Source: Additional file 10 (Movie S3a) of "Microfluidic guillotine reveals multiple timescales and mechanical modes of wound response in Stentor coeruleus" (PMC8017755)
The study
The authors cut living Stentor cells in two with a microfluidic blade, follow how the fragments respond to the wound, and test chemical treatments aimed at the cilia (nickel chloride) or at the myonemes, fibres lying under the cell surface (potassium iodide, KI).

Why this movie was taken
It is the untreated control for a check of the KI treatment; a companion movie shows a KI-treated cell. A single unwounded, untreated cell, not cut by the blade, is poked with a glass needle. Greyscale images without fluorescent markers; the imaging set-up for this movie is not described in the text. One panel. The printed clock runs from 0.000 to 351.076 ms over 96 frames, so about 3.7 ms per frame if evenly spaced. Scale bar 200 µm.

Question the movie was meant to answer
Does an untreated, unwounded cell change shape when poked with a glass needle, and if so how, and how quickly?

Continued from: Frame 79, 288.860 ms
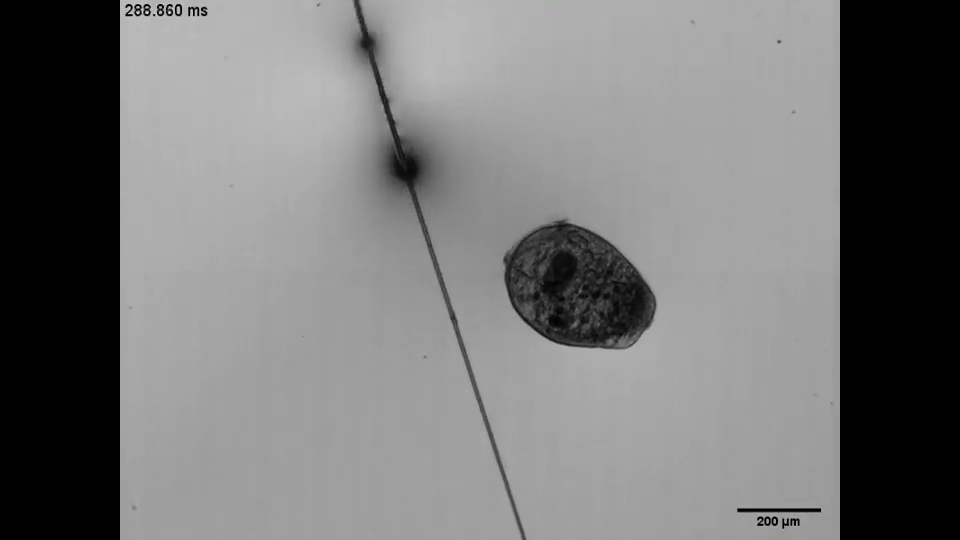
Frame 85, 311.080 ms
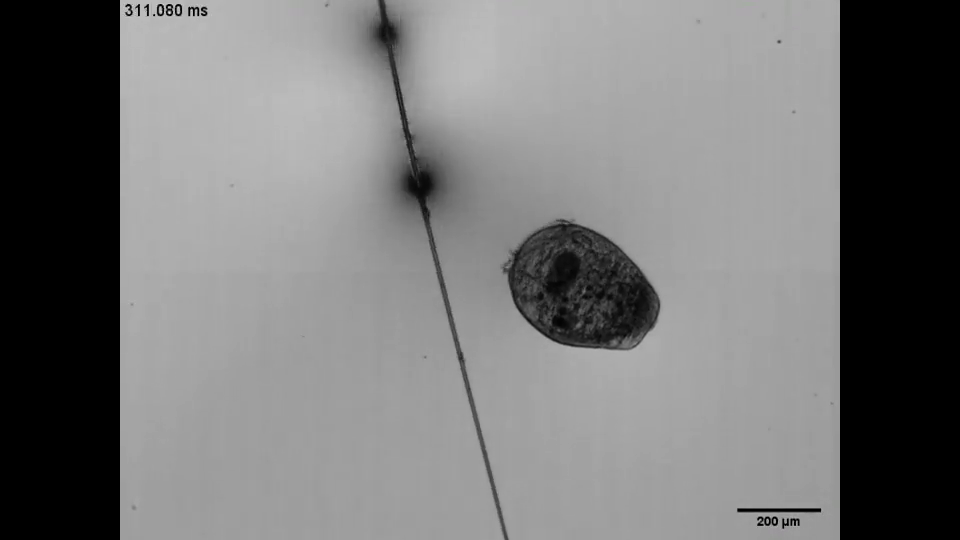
The *Stentor* now reopens its oral tuft and begins to move as a whole while keeping its contracted shape. The tuft facing the needle, folded and still for about 110 ms, springs out at about 295 ms into a ragged, splayed fringe that keeps changing, so its membranelles have probably resumed activity. The oral edge, food vacuole and posterior end then all shift about 10 µm away from the needle, roughly posterior end first and mostly after about 300 ms. Because these landmarks keep their spacing, this is neither a second myoneme contraction nor re-extension, about 135 ms after shortening ended.

In other work, calcium can reverse the membranelles' beat (PMC7017328), and movement with the posterior end leading would fit reversed beating. However, the needle also slides about 100 µm along its length, speeding up toward the end, and water it drags could carry the cell and pull the folded cilia open. Ten micrometres of drift cannot separate the two. If reversed beating drives it, the movement should outlast the needle's. The cortex still looks unbroken.

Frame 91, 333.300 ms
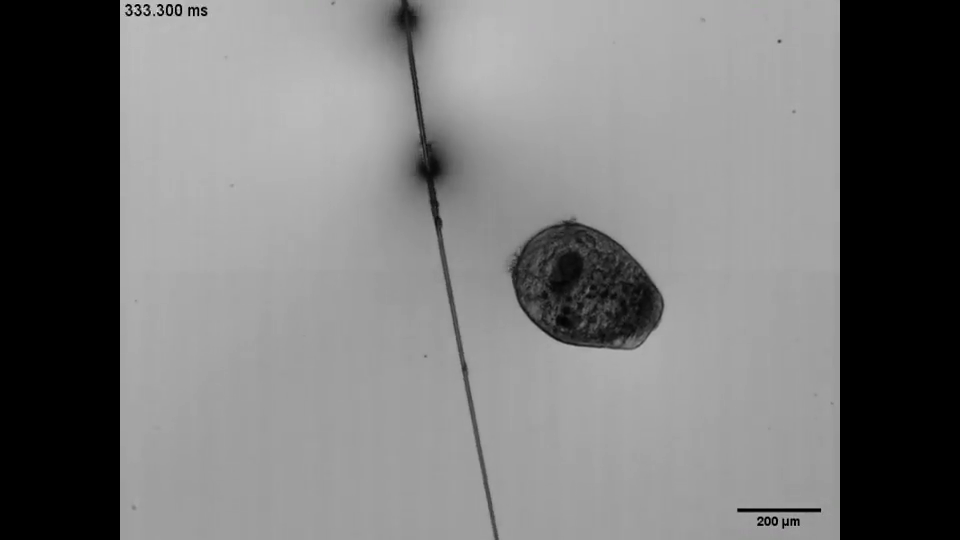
The *Stentor* keeps drifting in its contracted shape, more slowly than just before. Its oral edge, food vacuole and posterior end each shift another 8-10 µm with the posterior end leading. They keep their spacing, so about 155 ms after shortening ended there is still no second contraction or resolvable re-extension.

The drift now looks more like passive carriage than backward swimming. A few specks hundreds of micrometres away appear to move a similar distance in a similar direction, while others stay fixed and probably lie on the glass or optics. Moving water, or a small shift of the dish, would carry cell and specks together. The needle also keeps tilting and sliding, though more slowly, so the proposed test of drift outlasting the needle cannot yet be made. Reversed ciliary beating may still contribute.

The oral tuft facing the needle draws in from a splayed strand to a short fringe, compatible with beating membranelles, and the cortex looks unbroken.

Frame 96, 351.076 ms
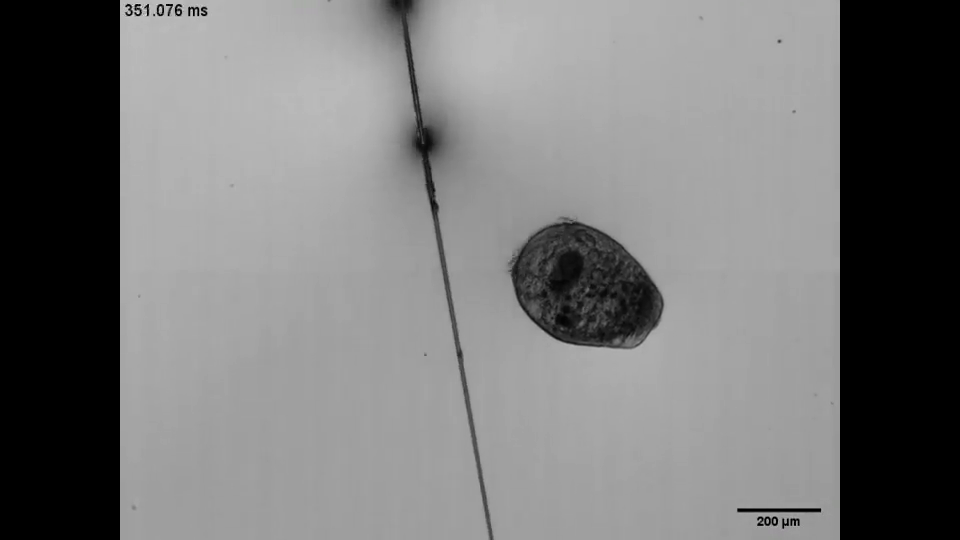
The *Stentor* has nearly stopped drifting and stays contracted to the end, about 175 ms after shortening finished. Its oral edge, food vacuole and posterior end each hold position to within a few micrometres, with no second contraction or resolvable re-extension. The needle still slides roughly 30 µm back along its length, so the drift ended before the needle stopped, and a free speck far from the cell also stopped and edged back. Sustained backward swimming is therefore unlikely, and a brief push by moving water fits better, although a short ciliary reversal is not excluded. The oral tufts spread into fine wisps that keep changing, so the membranelles are probably beating again, and the outline shows no wound.

Overall, this untreated cell shortened by about 12% in roughly 10 ms, as the needle lay along its oral edge, and stayed short after the needle left. That fits calcium-triggered myoneme contraction, the response KI is meant to test. The movie ends too soon to show recovery, and this partial contraction gives only a modest baseline.

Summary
*Stentor* contracts when a mechanical stimulus depolarizes its membrane enough to fire an action potential. In other work, calcium then makes the cortical myonemes shorten within milliseconds, and microtubule-supported re-extension takes tens of seconds (PMC9663998).

This cell began pear-shaped and about 450 µm long. Until about 162 ms it kept its length while the needle swept across its outline. It drifted slowly by 10-25 µm, and from about 147 ms it followed the needle's sweep toward its oral end, but its vacuole and inclusions were never hooked. Between 162.2 and 166.7 ms, as the needle slid off the oral region onto its edge, both ends moved together, and shortening was mostly finished by about 173 ms. The cell lost roughly 50 µm, about 12% of its length, and became about 7% wider. It stayed short after the needle left, with no resolvable re-extension or second contraction by 351.1 ms. The oral tuft that the needle touched lay folded and still until about 290 ms, then reopened. After about 300 ms the cell drifted posterior end first, probably carried by moving water, and nearly stopped by the end. The cortex looked intact throughout. Calcium, voltage and myonemes were not visible.

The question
Partly answered. The untreated cell changes shape: it shortens by about 12% and becomes plumper within roughly 10 ms. The frames at 162.2, 166.7 and 173.3 ms bracket the change; those at 111.1 and 200.0 ms show the cell before and after. Both ends moved together, the widening was about what constant volume requires, and the shape persisted without the needle through 273.3 and 351.1 ms. This favours active contraction over dragging or squeezing.

The exact moment and force of contact cannot be seen, so the delay from poke to response is unknown. The movie also shows one partial contraction in one cell, ends before recovery, and cannot by itself show what KI does.

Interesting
1. Shortening was mainly behind the food vacuole: the posterior end moved about 45 µm and the inclusions between closed up by a similar fraction along the body, while the oral edge moved back only about 10 µm. Myonemes may pull harder there, or the oral end may be stiffer or held by the needle. I am fairly sure of the pattern, unsure of the cause. Tracking cortical landmarks in cells poked at different sites would test this.

2. The cell fired only when the needle reached the oral edge, after over 150 ms of overlap elsewhere. The oral region may be more excitable, but the needle may simply not have pressed on the cell earlier; the cell began to follow it only some 15 ms before firing. Confidence is low. Calibrated pokes along the axis, filmed from the side with voltage recording, would separate these.

3. The oral tuft that the needle touched folded flat after the contraction, stayed as still as bare cortex for about 110 ms, then opened at about 295 ms and kept moving. Membranelles in other work beat at about 16-21 Hz (PMC7017328), so about two strokes should have been seen; a local pause in beating is likely. I am fairly sure of the stillness, less sure of the cause, since touch, calcium or later water flow could each contribute. Faster, closer imaging with tracer beads, with and without nickel chloride, could show whether beating stops or reverses.

